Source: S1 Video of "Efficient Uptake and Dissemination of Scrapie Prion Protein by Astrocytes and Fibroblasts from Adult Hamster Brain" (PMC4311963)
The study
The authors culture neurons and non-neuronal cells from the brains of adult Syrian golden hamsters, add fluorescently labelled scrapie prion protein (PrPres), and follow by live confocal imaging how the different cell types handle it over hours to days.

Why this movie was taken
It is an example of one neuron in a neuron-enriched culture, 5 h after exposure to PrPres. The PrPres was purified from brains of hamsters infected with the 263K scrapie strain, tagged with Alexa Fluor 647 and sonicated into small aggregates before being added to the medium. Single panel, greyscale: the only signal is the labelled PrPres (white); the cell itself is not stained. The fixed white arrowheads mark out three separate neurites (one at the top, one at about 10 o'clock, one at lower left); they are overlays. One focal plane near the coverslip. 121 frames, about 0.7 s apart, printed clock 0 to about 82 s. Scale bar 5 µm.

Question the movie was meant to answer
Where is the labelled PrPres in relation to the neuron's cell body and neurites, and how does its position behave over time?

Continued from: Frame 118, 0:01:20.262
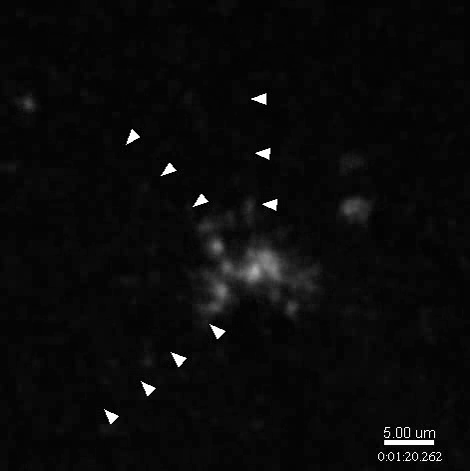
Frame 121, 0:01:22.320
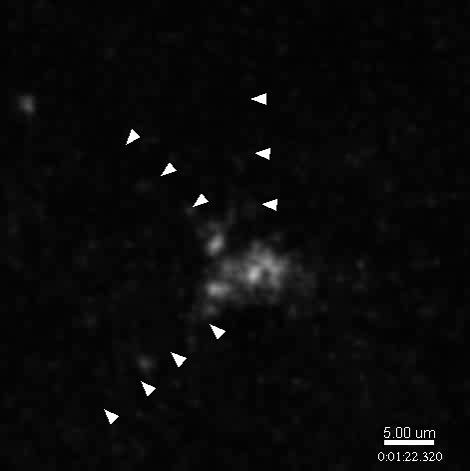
PrPres-loaded compartments keep regrouping within the soma as the recording ends, without new export. At the soma's lower left, the tail resolves into a punctum about 2 µm from its neighbour, at the neurite's base, then dims without entering. The right-hand core holds position while the curved band beside it sharpens and breaks into granular signal. The lower-edge punctum fades almost in place, probably by leaving focus.

The lower-left cargo reappears within 0.7 s where it had nearly vanished, supporting a change in depth, and stays stalled. The broad body outside the neurites jumps over 3 µm in 0.7 s, then disappears. That is faster than the cargo runs measured in this neuron, so it was probably a free aggregate in the medium.

Over 82 s, this neuron kept most detectable PrPres in its soma, while small loads moved both ways in all three neurites. The clearest export ran from the upper neurite's base past its last arrowhead; the longest inward travel was in the lower-left neurite. The step from soma into neurite was never resolved, and intracellular location remains inferred.

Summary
This neuron kept most of its detectable PrPres clustered in the presumed soma for 82 s, while small loads moved both ways in all three marked neurites. The puncta are probably endosomes and lysosomes holding poorly degradable aggregates, and motors on microtubules would explain their runs. Vesicles carrying a misfolded mutant PrP in cultured axons also move both ways, at 0.5–4 µm/s (PMC8694590).

In the soma, puncta repeatedly met and parted: two merged into one spot near 4 s and were separate again by 11.7 s. A linking band appeared at 20.6 s and broke up by 26.8 s. The right-hand cluster split near 58 s and closed again by 61.7 s.

In the lower-left neurite, one cargo advanced about 8 µm toward the soma between 28.8 and 42.5 s, ran about 2 µm back by 44.6 s, then mostly stalled. A smaller punctum left the base near 35 s, travelled almost 4 µm outward, and returned by 48 s. In the upper-left neurite, cargo probably ran outward near 25–27 s and inward at 33.6–36.4 s and 65–73 s. In the upper neurite, one speck went out near 11–14 s and came back by about 35 s; another ran about 11 µm outward between 41.2 and 58.3 s, past the last arrowhead.

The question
The movie answers this partly. PrPres lies mainly in the soma, with sparse puncta along the neurites. Its position is dynamic: somatic puncta regroup locally, while neuritic puncta stall, run and reverse. Comparing 0, 17.8, 36.4 and 53.5 s shows the lower-left cargo about 9–10 µm nearer the soma, though it never arrived. Comparing 45.3, 49.4, 52.8 and 58.3 s shows outward travel in the upper neurite.

These outward tracks begin at the neurite bases, inside granular signal, so the exit from the soma itself is inferred. With one plane and no membrane or organelle stain, the movie cannot prove that the PrPres is internal, identify its compartments or show net transfer over hours.

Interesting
1. The two excursions in the upper neurite differed: the first speck turned back, the second kept going at 0.6–1 µm/s. Which motors engage may decide whether PrPres leaves. I am sure of the second run, less of where it began. Label microtubules and endosomes, then make kymographs with kinesin or dynein inhibited.

2. The lower-left cargo reversed when it came within 1.7 µm of an outbound punctum, then stayed almost parked for over 30 s. Crowding, opposing motors or a microtubule end could explain this; a single encounter may be chance. Count reversals near and far from other cargo in many neurons.

3. Somatic puncta touched and separated within seconds. This could be brief endolysosomal docking, possibly with exchange of PrPres, or only overlap in depth. I am confident the contacts were reversible, but not that anything was exchanged. Load aggregates in two colours and image fast in three dimensions with LAMP1.

